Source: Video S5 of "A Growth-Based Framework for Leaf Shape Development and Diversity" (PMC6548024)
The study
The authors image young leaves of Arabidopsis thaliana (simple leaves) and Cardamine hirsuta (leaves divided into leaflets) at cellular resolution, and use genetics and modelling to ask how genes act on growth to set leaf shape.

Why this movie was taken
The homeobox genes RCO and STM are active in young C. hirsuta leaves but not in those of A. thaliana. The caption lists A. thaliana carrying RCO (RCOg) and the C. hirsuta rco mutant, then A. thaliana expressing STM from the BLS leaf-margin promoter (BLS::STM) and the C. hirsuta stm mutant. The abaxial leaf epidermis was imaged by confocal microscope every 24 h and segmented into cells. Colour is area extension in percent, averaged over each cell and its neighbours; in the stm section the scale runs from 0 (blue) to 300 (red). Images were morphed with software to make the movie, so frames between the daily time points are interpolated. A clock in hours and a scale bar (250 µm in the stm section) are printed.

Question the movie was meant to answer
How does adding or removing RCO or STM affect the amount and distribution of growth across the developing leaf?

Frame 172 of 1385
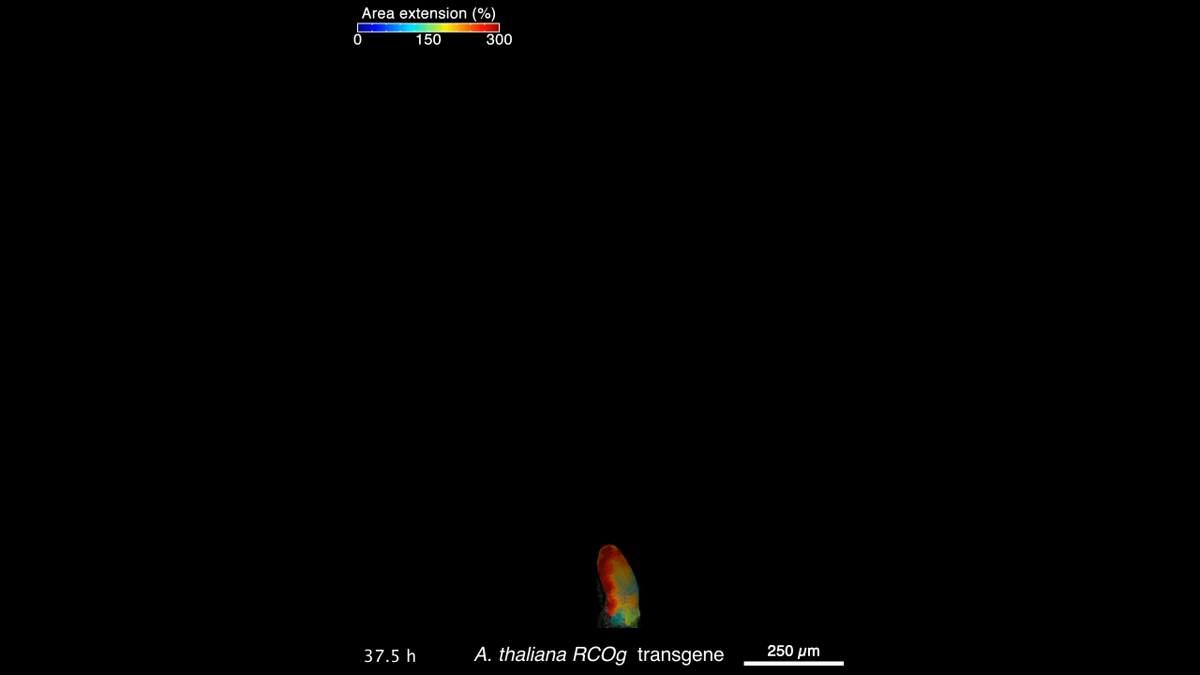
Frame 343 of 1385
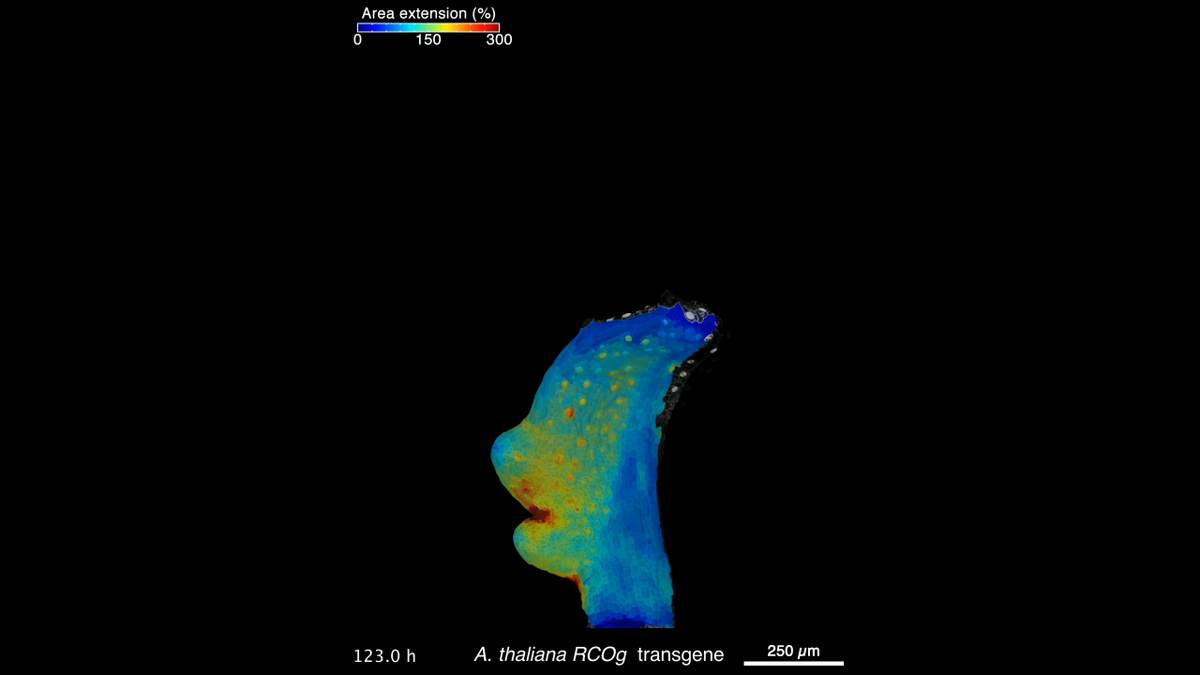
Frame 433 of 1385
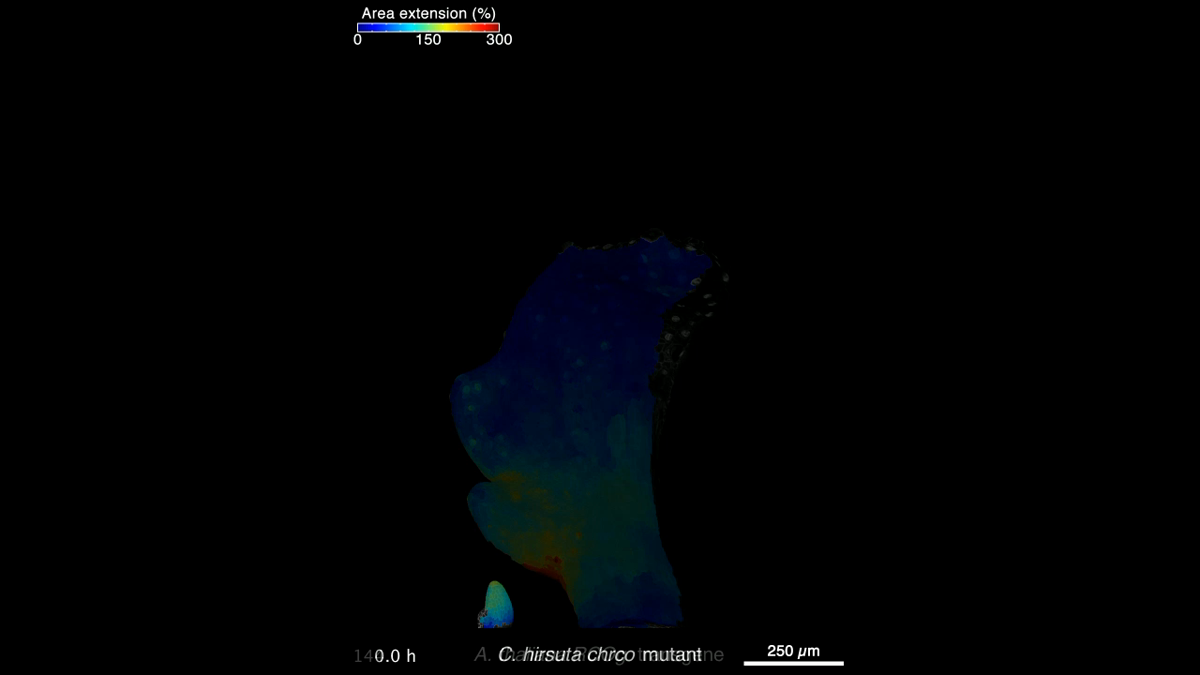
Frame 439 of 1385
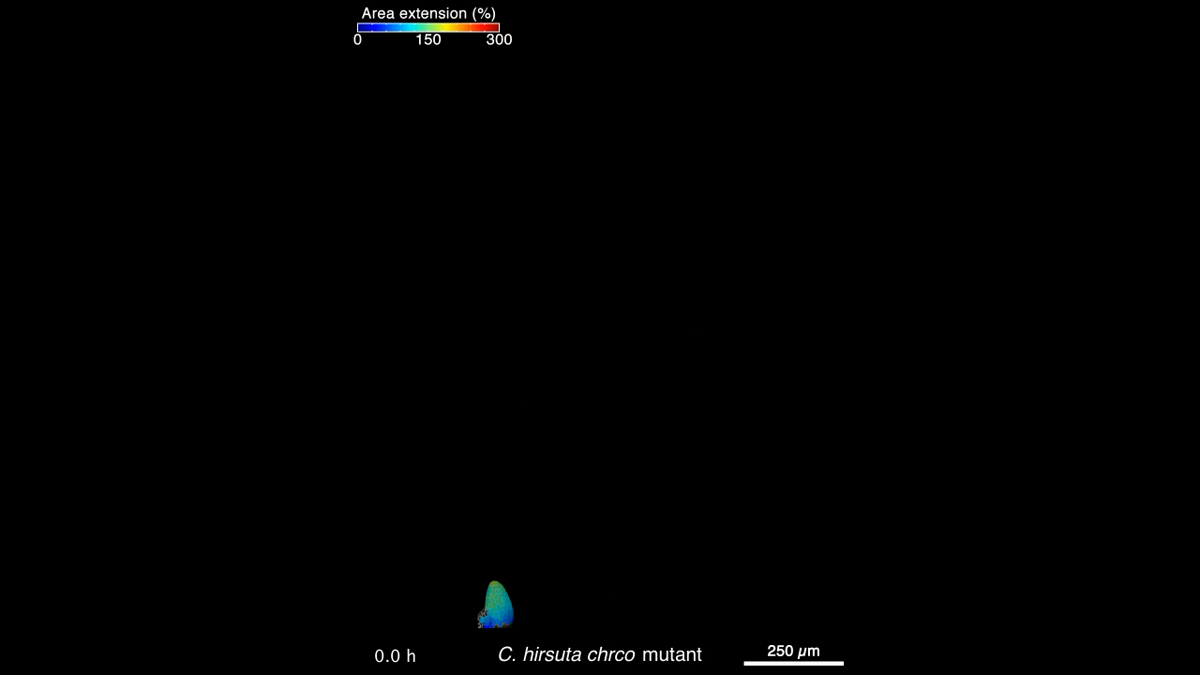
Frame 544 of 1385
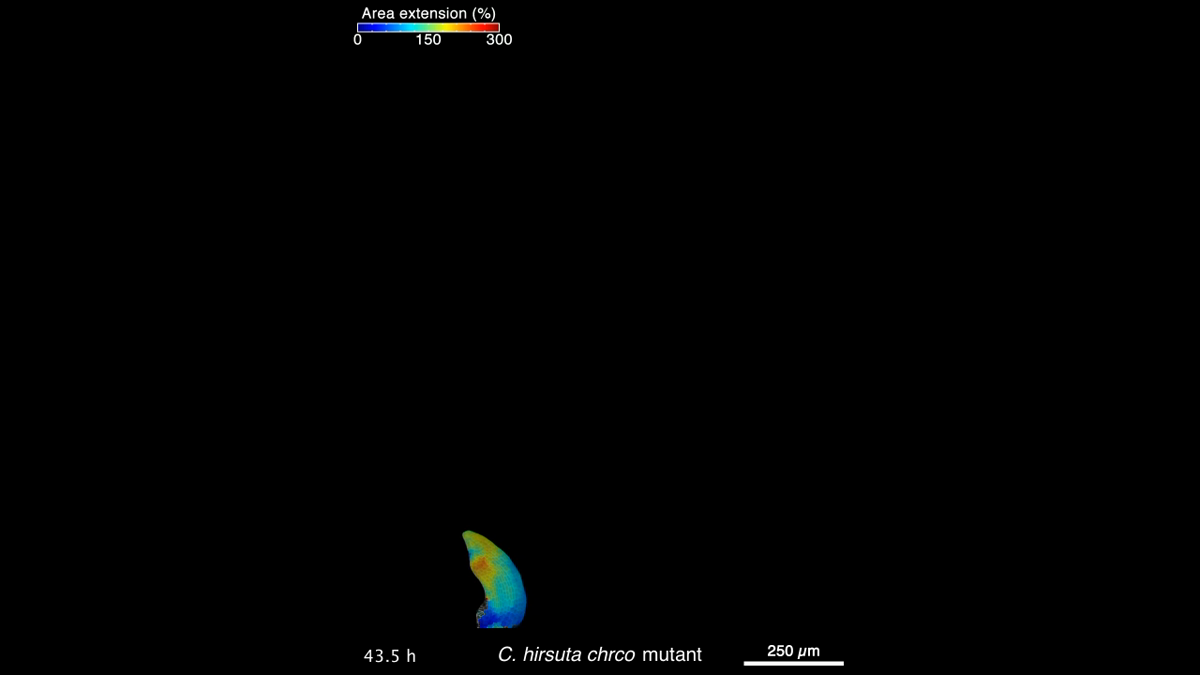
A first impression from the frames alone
The sinus becomes the fastest-growing tissue in the RCO-carrying leaf, then the peak jumps base-ward. Seen: at 69-72 h the outgrowths are near 300% and the sinus lags. By 108-123 h the outgrowth tips have slowed and the sinus is at or near the top of the scale. By 144 h it has dropped to about 150-200%, and the near-300% patch lies below the second outgrowth. Known: RCO represses growth at the flanks of outgrowths, so lasting repression predicts a slow sinus. Inference: sinus cells may be held back early, mature late and then catch up when RCO fades. A general base-ward retreat of growth could give the same sequence.

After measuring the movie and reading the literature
Leaf notch grows fast after its lobes slow
In the one RCO-carrying Arabidopsis leaf shown, the notch between two lobes is still growing fast after the lobe tips slow and the fastest growth is then found below the lower lobe; the one ordinary leaf measured also has a fast notch beside a slow tip, but a narrower one and without the same base-ward shift.

What could not be tested comes first. These leaves have no RCO or CUC2 time course and no sinus lineage, so the cause stays open. One RCO leaf and one wild-type leaf were measured.

RCO is thought to carve leaf edges by holding back growth beside each outgrowth. The first reader saw the notch between two lobes become the fastest tissue and suggested that held-back cells catch up when RCO fades.

The late fast notch is real in 1 of 1 RCOg leaf. It grew 278% in the day ending at 120 h, against 105% and 136% at the lobe ends; the margin profile peaks at 285% beside the vertex. At 144 h the notch is at 157% or less and the peak, about 260%, lies below the lower lobe. Unaveraged maps in Fig. 4O and S2G show it too, so smoothing and morphing did not create it. Each map shows the previous day.

Two corrections. The early lag is small at disc scale (234% against 264-283% at 72 h), and by 96 h the peak already lies beside the notch. There is no single jump: the lower patch is at 248% by 120 h and the upper one then fades.

Wild type, which lacks RCO, gives a mixed answer. For an ordinary cause: in 1 of 1 leaf its sinus reads 237% at 120 h while the nearby tip reads 70%, and a fast patch lies below the second serration (Fig. S2A). Against it: that sinus climbs from 102% to 238% between 72 and 96 h, as if released; it does not fall at 144 h; its fast patch is narrow (168% against 266% in 8-pixel discs at 120 h); and its maximum goes from below the serration at 120 h to the sinus at 144 h, the reverse of a base-ward move.

I still favour, at about 50%, tip-first maturation that leaves notch and lower margin as the last fast tissue, with deeper RCO lobes widening the patch. Release of a shared sinus brake such as CUC2 (20%) fits the wild-type rise and the paper's 3-5 DAI window. Release from RCO (15%) fits the slow vertex cells at 5 DAI and fast ones at 6 DAI in Fig. S2G, but expression is shown at one stage. A cleft artefact (10%) is made less likely by the depth of the patch and divisions nearby.

The paper plots the pattern and, in the passages read, calls RCO a local growth inhibitor without noting it. Fig. S5 was not opened. What remains is modest: in this leaf the notch is not slow at 5-6 DAI.

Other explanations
1. End of a sinus repression shared by both genotypes, for example CUC2: about 20%. For: wild-type sinus 102 to 238 between 72 and 96 h; the paper gives reduced wild-type sinus growth for 3-5 DAI only. Against: CUC2 was not imaged in these leaves; the RCOg sinus had only a small lag at disc scale.
2. Release from RCO repression and catch-up (first reader): about 15%. For: slow then fast vertex cells; wider patch in RCOg than in wild type; RCO:VENUS marks the base below the young lobe (Fig. 4V). Against: single-stage expression image, no lineage, small early lag, and a rise also in wild type without RCO.
3. Segmentation or fold artefact in the cleft: about 10%. For: very tight concave vertex; tissue hidden at 5 DAI and exposed at 6 DAI would seem to grow. Against: the patch reaches several cells inward and some high-division cells lie near the notch (Fig. S6E).
4. Neighbour averaging, morph blending or other: about 5%. Against: the unaveraged maps in Fig. 4O and S2G show it.

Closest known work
PMC6548024 (opened; source), nearest: the same RCOg growth maps show the pattern. Left as new: only the remark and numbers that the RCOg sinus is the fastest margin tissue at 5-6 DAI, in one leaf.
PMC6363235 (opened, passages): CUC2 is an early trigger, dispensable for later tooth growth; sinus angle keeps falling after CUC2 is undetectable. Same: time-limited sinus control. Differs: no RCO, and no cell growth maps in those passages.
PMC5131777 (opened, passages): RCO represses growth at the leaf base and its protein has reduced stability; no sinus growth time course in those passages.
PMC12165315 (abstract only): suppressor screen in RCO-expressing A. thaliana with deep lobes.

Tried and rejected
Automatic extrema of the left margin were noisy and were replaced by margin profiles and hand-placed discs. Disc size hardly changes RCOg at 120 h but strongly changes wild type. Flow through the morph ranked the sinus first but undershot it and failed at lobe edges. My earlier statement that wild type shows the same sequence was too strong and is withdrawn: its maximum moves in the other direction and its sinus has a larger early lag. C. hirsuta wild type, rco and BLS::STM were viewed, not measured.

